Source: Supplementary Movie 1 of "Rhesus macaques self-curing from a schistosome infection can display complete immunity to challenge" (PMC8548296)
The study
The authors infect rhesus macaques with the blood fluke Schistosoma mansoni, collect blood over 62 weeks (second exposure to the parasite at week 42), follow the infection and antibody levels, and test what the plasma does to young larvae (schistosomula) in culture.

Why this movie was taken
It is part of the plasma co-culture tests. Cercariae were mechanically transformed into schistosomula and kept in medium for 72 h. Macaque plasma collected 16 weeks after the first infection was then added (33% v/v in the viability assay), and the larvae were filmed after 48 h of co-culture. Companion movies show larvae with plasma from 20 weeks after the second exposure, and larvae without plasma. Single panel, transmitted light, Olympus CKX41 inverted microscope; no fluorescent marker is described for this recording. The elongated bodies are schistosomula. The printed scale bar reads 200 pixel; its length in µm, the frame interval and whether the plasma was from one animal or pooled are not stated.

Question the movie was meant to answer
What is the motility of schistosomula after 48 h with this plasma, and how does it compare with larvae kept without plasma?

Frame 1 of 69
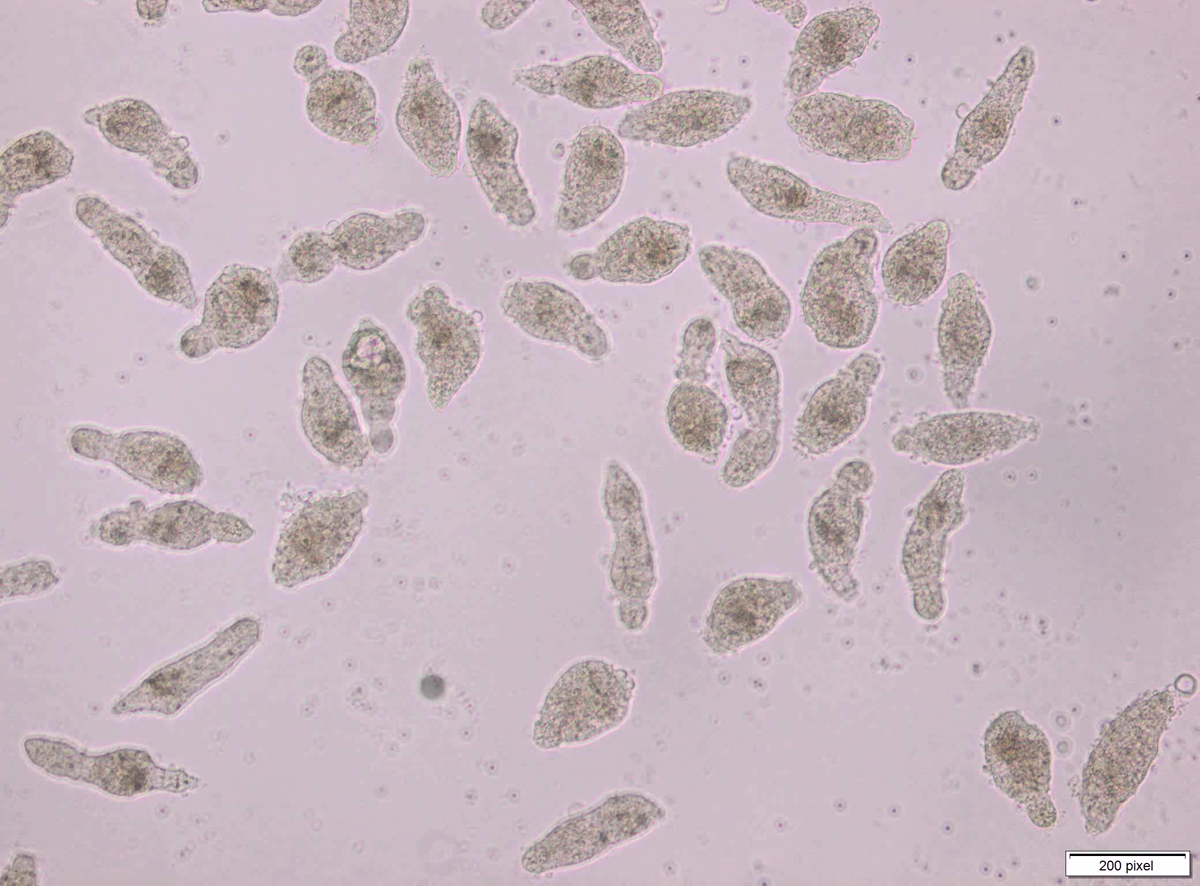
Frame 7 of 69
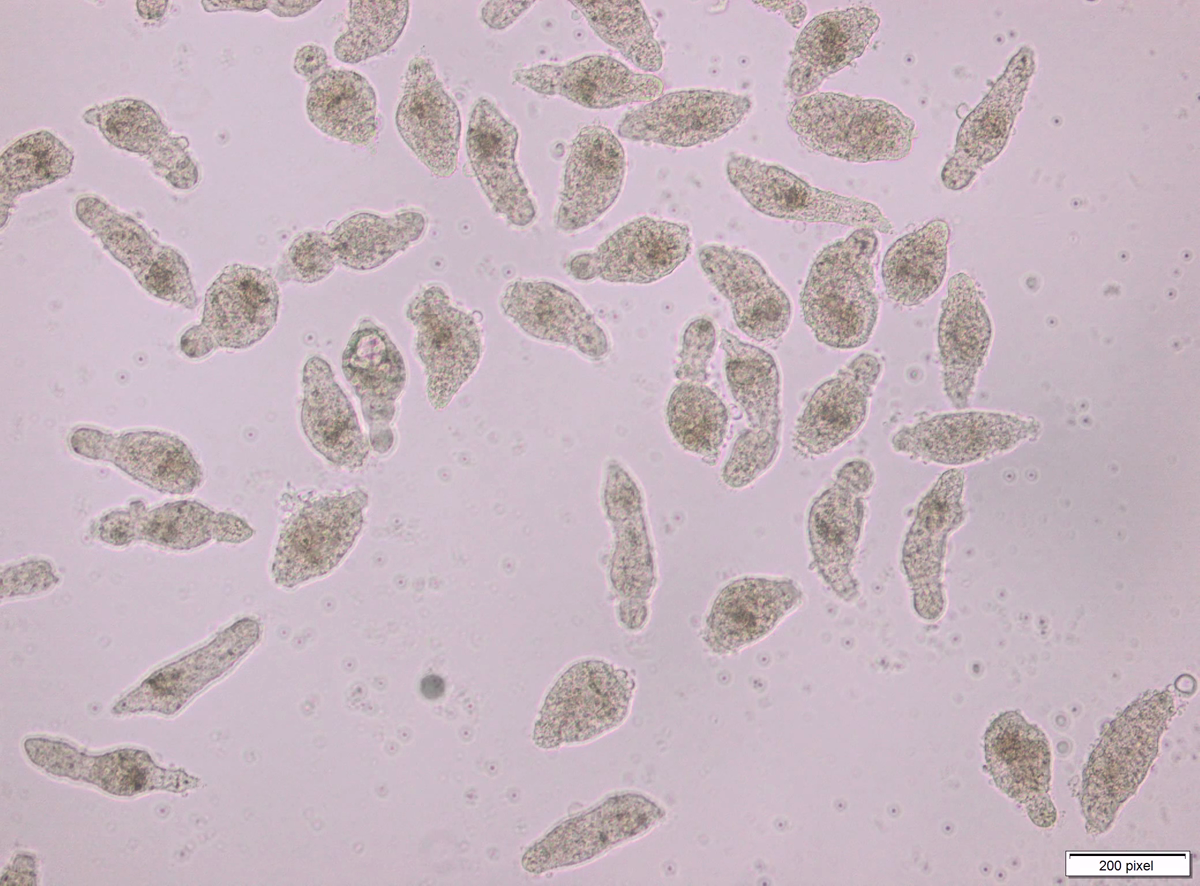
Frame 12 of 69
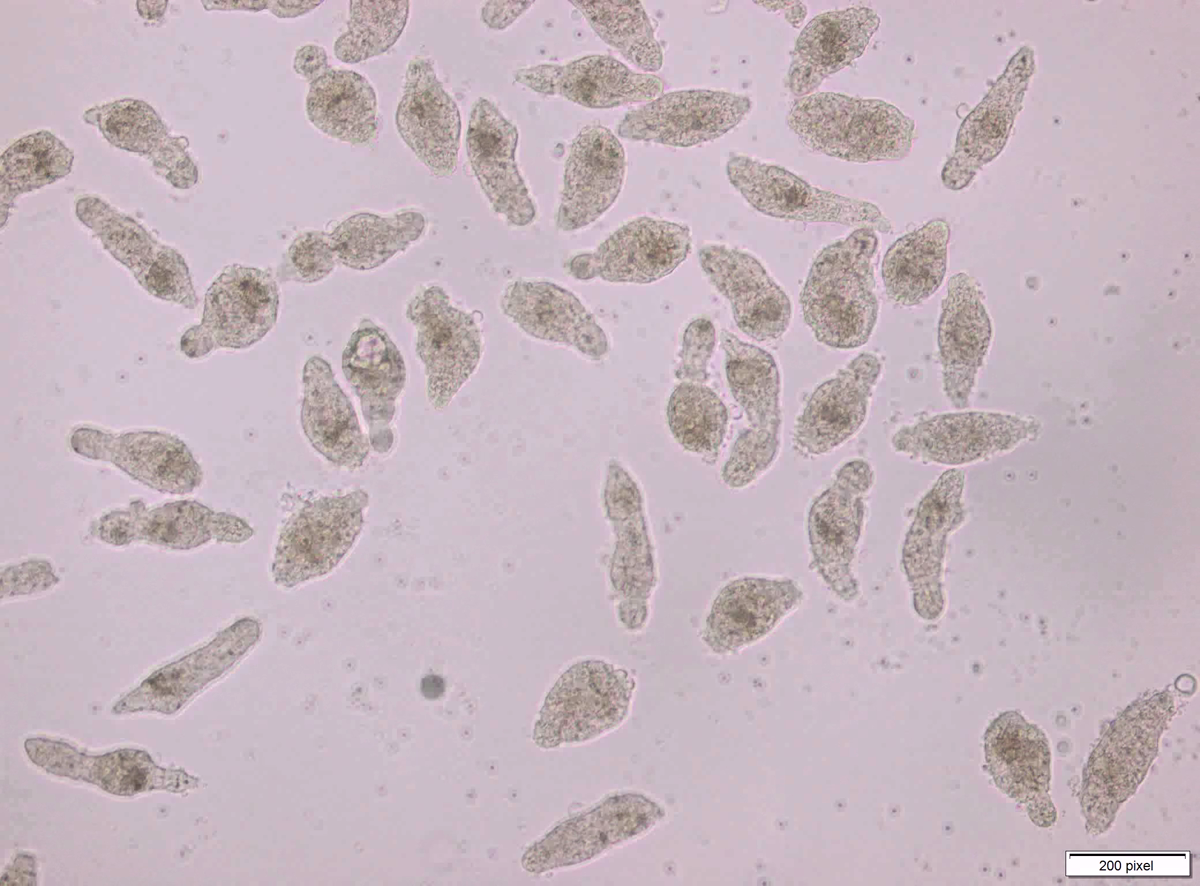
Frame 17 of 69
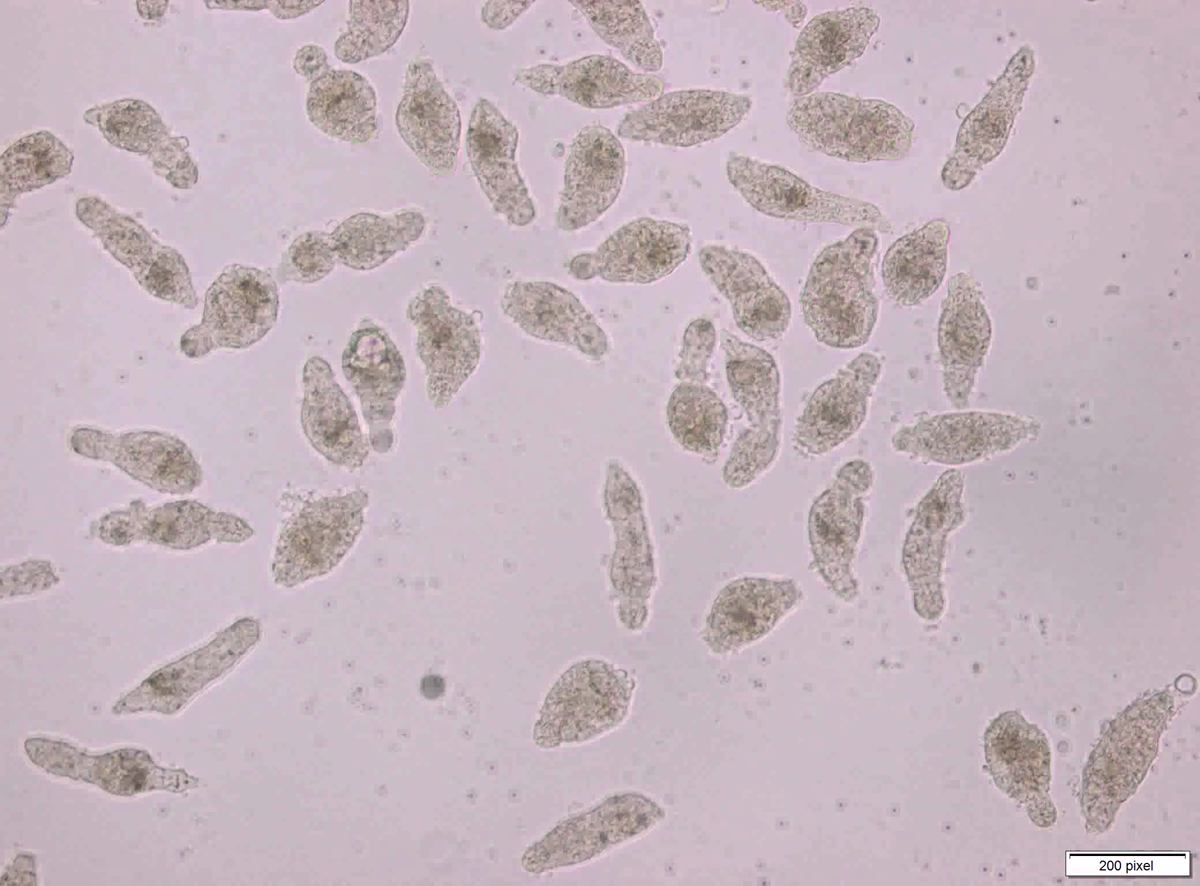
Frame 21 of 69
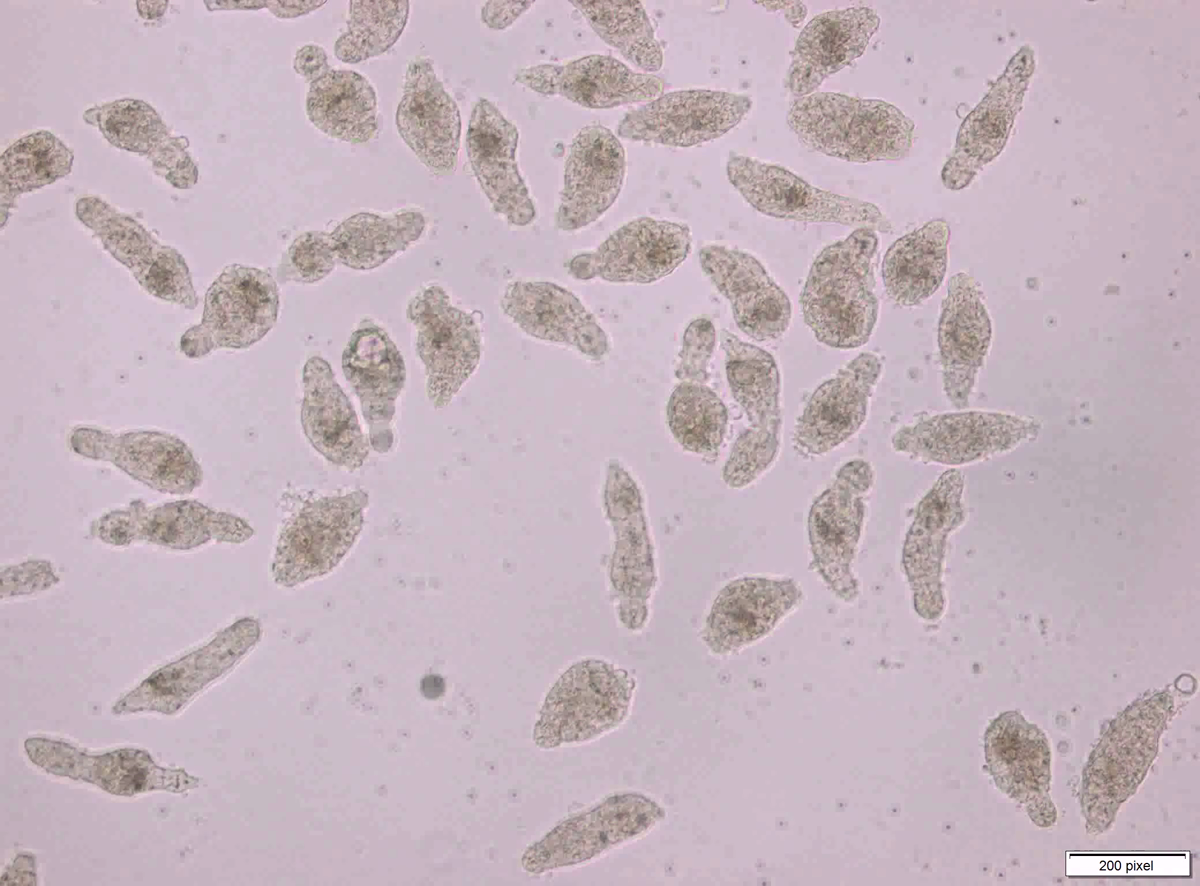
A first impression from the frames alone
One schistosomulum keeps active muscle while about 48 neighbours are motionless. The frames show this larva drawing back its narrow end, then extending it (about frames 22-37), withdrawing it by about frame 52 and extending it again by about frame 62, while its middle arches out of view. Adjacent larvae keep their places, and reversal excludes simple drift. Whatever stopped the others was therefore not absolute in this well. Its visible margin lacks the beaded fringe seen on many still larvae. I infer that survivors may be better masked, renew the tegument faster or bind less antibody, but it could simply be dying later. One partly visible animal cannot separate these.

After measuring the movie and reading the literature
One moving larva among still, plasma-treated larvae
After two days in plasma from infected macaques, 1 of about 49 fluke larvae in one short clip still bends and stretches while the others do not move, which fits the incomplete killing the paper already plots.

What could not be tested comes first: one short clip at one time point, without surface staining, cannot tell late dying from resistance. The cause of this larva's survival is inference throughout.

What is seen is clear. Of about 49 schistosome larvae that had spent 48 h in plasma taken 16 weeks after infection, one moves. At the top edge, its narrow tip extends about 20 px between frames 21 and 41, withdraws about 9 px by frame 51 and extends about 8 px again, while its waist and body leave the field. Drift is at most 0.55 px. After drift correction, 6 of 1,140 image blocks decorrelate, all on this animal; the same test marks 1,403 of 1,409 blocks in the no-plasma movie. An interior-only score agrees: r = -0.14 for this larva, at least 0.970 for the other larval components. One correction: I found no withdrawal before the first extension.

Movie 2, with plasma from 20 weeks after challenge, has about 5 movers of roughly 43 larvae, from a crawler to weak twitchers. The difference from 1 of 49 is not significant (p=0.09), and the fields are unmatched.

The clean margin does not mark this larva out. Its dark-rim score is 32.8, but still edge-cut larvae reach 32.4 and 32.3. In Movie 2 moving components tend to have darker rims (5 of 33; p=0.003), but the result weakens to p=0.054 with a strict cut-off, one still larva has the darkest rim of all, and contour roughness shows no difference. Another laboratory's viability score already pairs a smooth surface with contraction.

The simplest account is incomplete, graded immobilisation, with this animal in the unaffected or slow tail. Passive pushing by an unseen larva is unlikely, given the bending and reversal, but most of the body is out of view.

The paper says only that motility is 'strongly affected'. It plots partial ATP loss at week 16, shows larvae that exclude PI after post-challenge plasma, and links prolonged survival of a minority of adult worms to heterogeneity. The nearest other paper, PMC11588701, reports 10-20% survival of new schistosomula in human complement, C3 on survivors, and the idea that some larvae mount evasion sooner. Only the count of movers is added here.

Far fewer larvae move than bulk ATP might suggest, so immobilisation before death is possible, but the wells are not matched. I score interest low.

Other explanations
1. Late dying (a form of the best explanation; about 60% as the cause for this individual). For: one time point; weak twitchers in Movie 2. Against: nothing measured; untestable here.
2. Intrinsic resistance: masking, faster tegument renewal or less antibody (about 15%). For: the paper infers heterogeneity among adult worms; another group suggests some larvae mount evasion sooner. Against: no marker; in that study survivors still carried C3, so low opsonisation is not necessary.
3. Passive motion, i.e. flow or being pushed by an unseen larva (about 5%). For: the body is cut by the edge, and in Movie 2 a larva beside the crawler also decorrelates and may be pushed. Against: bending and reversal, drift at most 0.55 px, no neighbour moving.
4. Codec artefact (<1%). For: block refreshes. Against: coherent shape change confined to one animal.
5. Many neighbours are immobilised but alive (about 35%, compatible with the best explanation). For: plotted ATP exceeds the moving fraction. Against: granular, fringed bodies; movie and ATP wells are not matched.
6. Culture death or general toxicity of macaque plasma. Against: no-plasma larvae are vigorous and Wk0 plasma gives about 100% ATP. For: no Wk0-plasma movie, and naive rhesus serum harmed larvae in another laboratory.

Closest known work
Nearest: PMC11588701 (opened in passages): 10-20% of new schistosomula survive human complement, survivors look viable while carrying C3 fragments, and the authors suggest some larvae ramp up evasion sooner. Same: surviving minority in a killing serum, with heterogeneity proposed. Differs: human serum, newly transformed larvae, alternative pathway. What is left as new: only the count, 1 of about 49 in this plasma clip.
PMC8548296 (source, opened): incomplete killing plotted and adult-worm heterogeneity discussed; no per-larva motility.
PMC8103320 (opened in passages): viability score pairs no movement with granulation and rough outline, and regular contraction with a smooth surface. Differs: sera from naive hosts.
PMC10110957 (opened in passages): infected rhesus serum with guinea pig complement kills 3-h schistosomula, scored as percent non-viable at 48 h. Differs: larval age, added complement.
PMC7318103 (opened in passages): immune baboon sera kill a share of schistosomula with complement; death scored by motility, granularity and blebbing. Differs: vaccine sera.

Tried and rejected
Automatic tip tracking without excluding a neighbour failed; redone with connected components. TV-L1 optical flow diverged and was discarded. Segmentation merges touching larvae (42 and 33 components, not larva counts). My first rim test (p=0.0002) used a motion score that a dark rim can inflate; it was replaced by interior-only motion (p=0.003, or 0.054 with a strict cut-off). That stricter score misses some movers seen by eye: the curled larva at (590,190) has interior r 0.92 but decorrelated blocks. Contour roughness did not separate movers. A vacuolated larva near (375,370) is unchanged in frames 1-61. The beaded larva in Movie 2 barely changes and is not counted as a mover.

